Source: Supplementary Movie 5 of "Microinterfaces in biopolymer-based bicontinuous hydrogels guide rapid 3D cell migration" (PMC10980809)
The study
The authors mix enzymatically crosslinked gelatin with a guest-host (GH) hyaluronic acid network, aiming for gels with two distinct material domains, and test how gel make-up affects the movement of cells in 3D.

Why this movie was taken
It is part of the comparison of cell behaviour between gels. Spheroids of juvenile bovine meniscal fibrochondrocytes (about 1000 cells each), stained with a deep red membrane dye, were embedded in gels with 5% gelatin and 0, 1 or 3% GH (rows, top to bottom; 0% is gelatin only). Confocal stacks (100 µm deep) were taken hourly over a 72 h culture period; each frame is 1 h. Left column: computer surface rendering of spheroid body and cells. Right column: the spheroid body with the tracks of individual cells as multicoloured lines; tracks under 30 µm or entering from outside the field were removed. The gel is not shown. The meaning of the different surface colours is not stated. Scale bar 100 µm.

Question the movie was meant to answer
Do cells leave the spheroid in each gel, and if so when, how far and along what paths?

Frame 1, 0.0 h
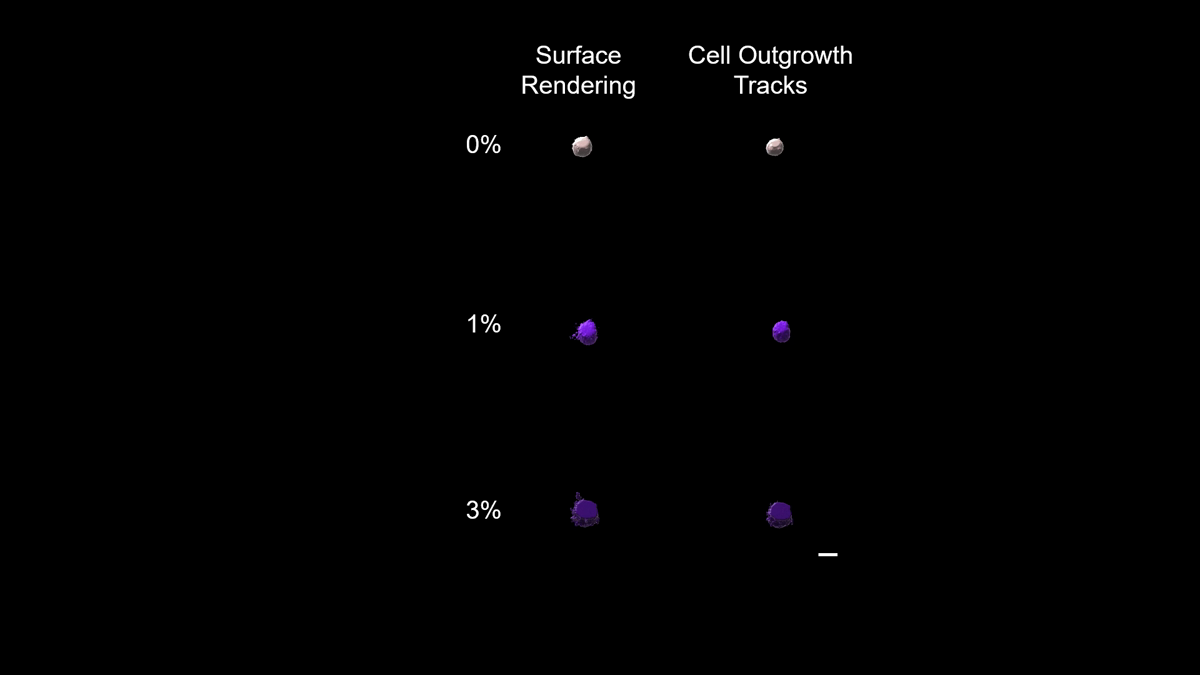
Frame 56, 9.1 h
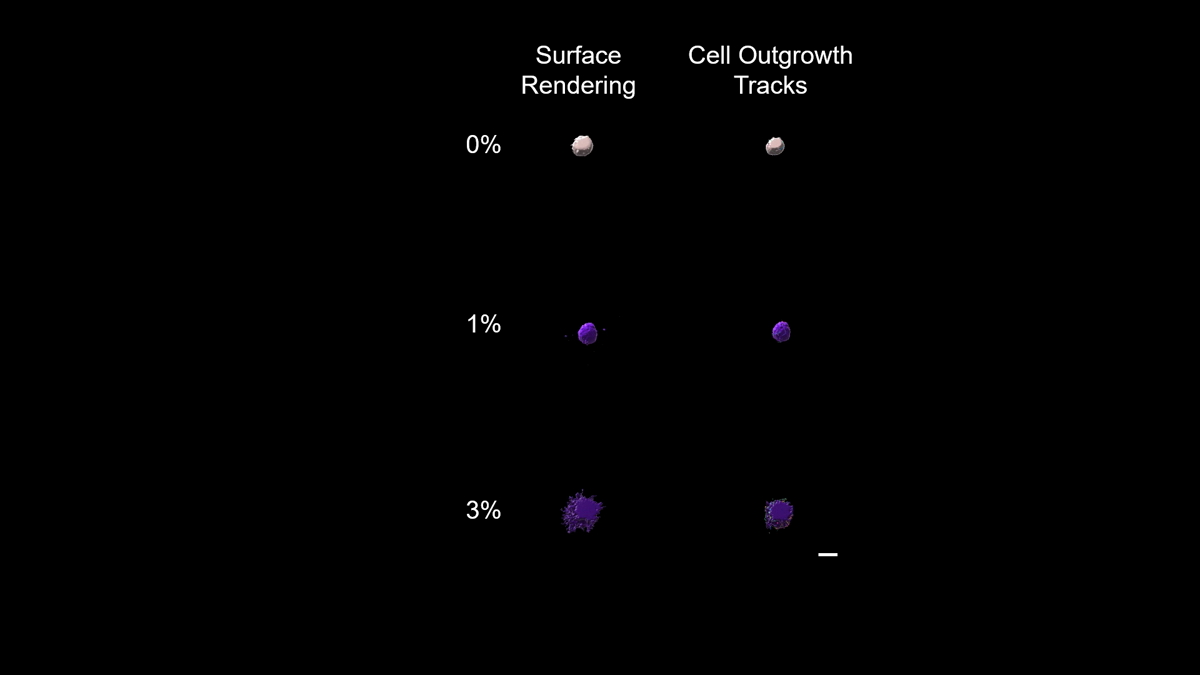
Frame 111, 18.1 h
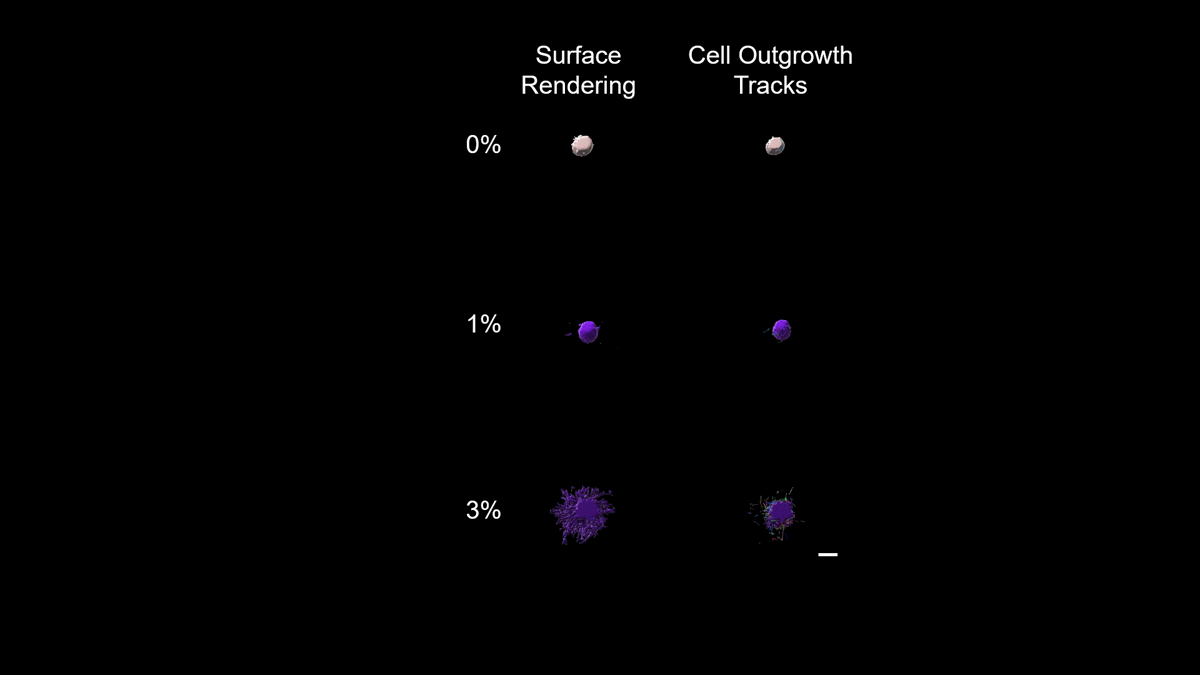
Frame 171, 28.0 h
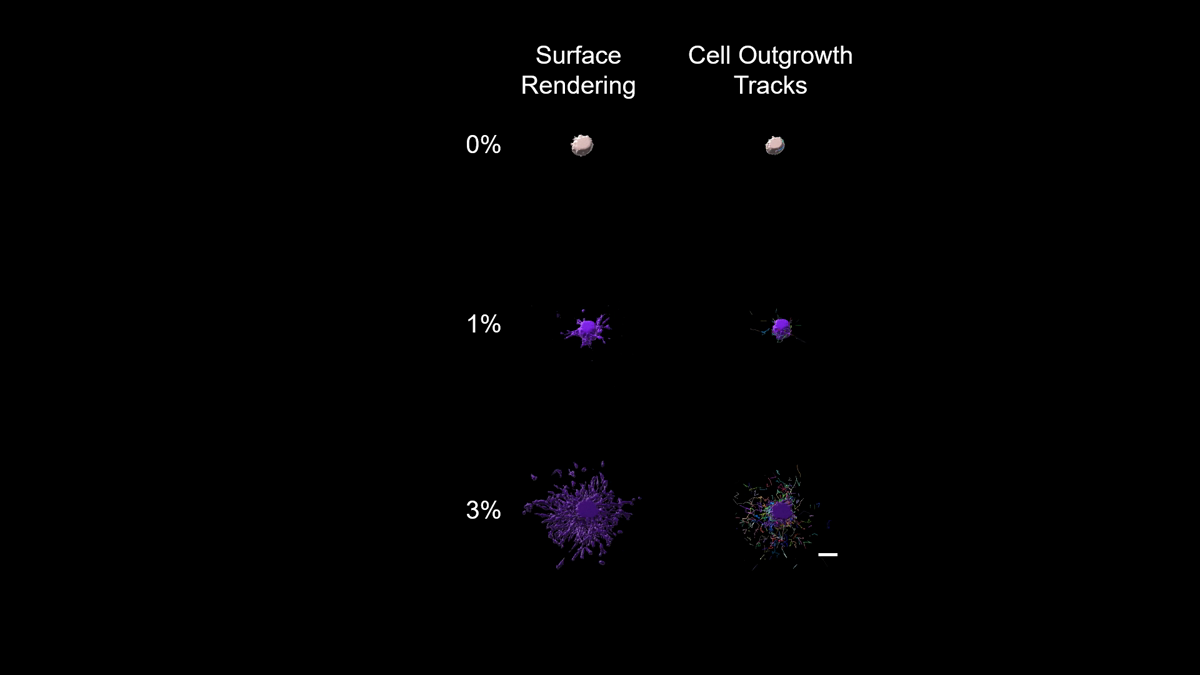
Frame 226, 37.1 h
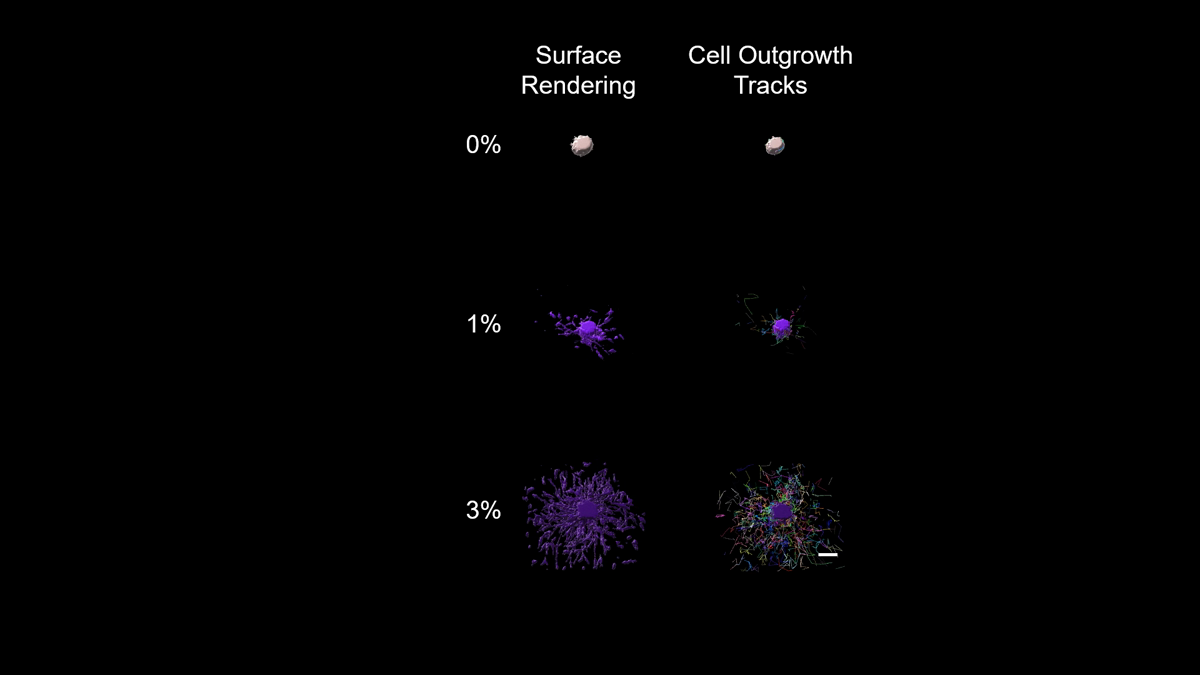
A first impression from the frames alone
Three different gels change behaviour within the same 20 to 24 h window. Seen: the gelatin-only spheroid, fairly smooth until about 18 h, looks scalloped with blunt bumps from about 20 h. The 1% spheroid bears projections at 20 h and strands by 22-24 h. In 3%, leading cells start to separate from strands from about 23 h. If gel structure alone set the timing, these transitions would not be expected to coincide. Inference: a shared clock may act on top of the gel, such as build-up of proteases, recovery from spheroid handling, a contractility switch, or an external event such as a medium change. In 0% the same activation would then be blocked by the gel and produce only bumps. With one spheroid per gel, coincidence is possible.

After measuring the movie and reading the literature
No shared 20-hour switch in three gels
An apparent switch of three cell clusters at 20 to 24 hours comes from comparing a different event in each gel: when the same event is compared, cells reach out at different times in different gels, and only one of six clusters does so inside that window.

The tests that would settle cause (replicate hourly stacks, inhibitors timed before 20 h, acquisition log) could not be run. The claim of a shared window could be tested, and it failed.

The first reader compared bumps in gelatin, strands in 1% gel and detached cells in 3% gel. I applied one measure to all: attached outgrowth more than 30 µm beyond the core. In this movie it is present from the start in 3%, begins at 22 h in 1% and never occurs in 0%. In Movie 4, raw fluorescence of apparently different spheroids, it begins at 10, 15 and 31 h. One of six spheroids falls in 20-24 h, and the order by gel is the same in both sets. Detachment tells the same story: 26 and 16 h in 3%, 34 and 28 h in 1%, never in 0%.

The gelatin-only spheroid is not smooth until 18 h. Bumps of one or two pixels can be seen from 5-6 h and most by 17-18 h; bumps over 10 µm appear at 5 h here and 9 h in Movie 4. That meets the first reader's own condition for refutation. The 1% spheroid has a true lag and a clear departure at 18-22 h.

The movie adds false synchrony. All three left renderings are held at the same nine hours, including 21 and 25, and steps just before holds are larger than usual in all three rows.

Some measurements point the other way. Breaks in 0% area (21.5 h, though a stop in growth), 1% area (21 h) and 3% detachment (20.5 h, wide interval) include the window, and 0% solidity crosses its threshold at 23 h. A few Movie 4 breaks also lie at 20-22 h. At 10 µm, 0% moves before 1% in this movie, so the gel order is not shown for the smallest bumps.

The paper plots unequal starts in replicates: on day 1, outgrowth is near zero in 0% and 1% but clear in 3% (Fig 3d), and 3% speed ramps up until about 30 h (SI Fig 9a). Live-imaging Methods state no medium change. Matrix-dependent invasion delay is already published for cancer spheroids (PMC11665421).

Seen: unequal, mostly gradual starts in these six spheroids and shared display holds. Untested: that gel structure causes the delays. At about 85% I judge the common switch not real; a weak shared influence remains possible.

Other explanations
1. Shared cell clock (recovery, proteases, contractility), about 6%. For: 1% in Movie 5 departs at 20-22 h; some breaks include 20-24 h; mean speed in 3% climbs from about 17-20 h (SI Fig 9a). Against: 1 of 6 spheroids starts 30 µm outgrowth in the window; 3% starts in the first hours in 2 of 2; detachment in 3% differs by 10 h between movies (26 and 16 h). Protease or contractility timing is untested.
2. External event (medium change, stage), about 3%. For: would hit all wells. Against: the live-imaging Methods, read in full, state no medium change, which does not prove none occurred; no common step in Movie 4.
3. Display artefact alone explains all three changes, about 6%. For: shared holds with larger preceding steps in 3 of 3 rows; 0% bumps are only 1-2 px of a thresholded surface. Against: 1% strands and 3% detachment persist and grow for many hours, and like events occur in raw fluorescence. As a contributor it is shown, not a rival.

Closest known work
PMC11665421 (opened) is nearest: cancer spheroids in collagen and GelMA, with an explicit invasion onset time that lengthens in tighter matrix (MV3 3, 5, 11.5 h; A549 15, 24, 57 h; none in 50 mg/mL GelMA). MMP inhibition only minimally changed onset, particularly in collagen. Same: matrix-dependent lag and no exit from the densest gelatin gel. Differs: cancer cells, single-phase gels. 
PMC10980809 (source, opened): same cells and gels; replicate outgrowth by day.
PMC10753497 (search abstract only): tumor cells at a collagen interface, jamming tuned by density and proteolysis.
What is left as new: nothing beyond hourly values from two spheroids per gel.

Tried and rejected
First crops missed the spheroids and were redone. Outgrowth radius r99 was contaminated by labels and stray specks and was replaced by attached reach. Right-edge clipping in the first 0% montage was corrected. Solidity is erratic once strands touch, so its breaks in 1% and 3% are weak. Pixel size differs between movies (5.56 and 2.04 µm) and Movie 4 is a single plane, so small thresholds are not strictly comparable; 30 µm was chosen for reporting after seeing all thresholds (10-40 µm), and at 40 µm the result is similar: 1 of 6 in the window. The 1% lag and departure served as the positive case, found by all metrics. Independence of the Movie 4 spheroids was judged only by eye.

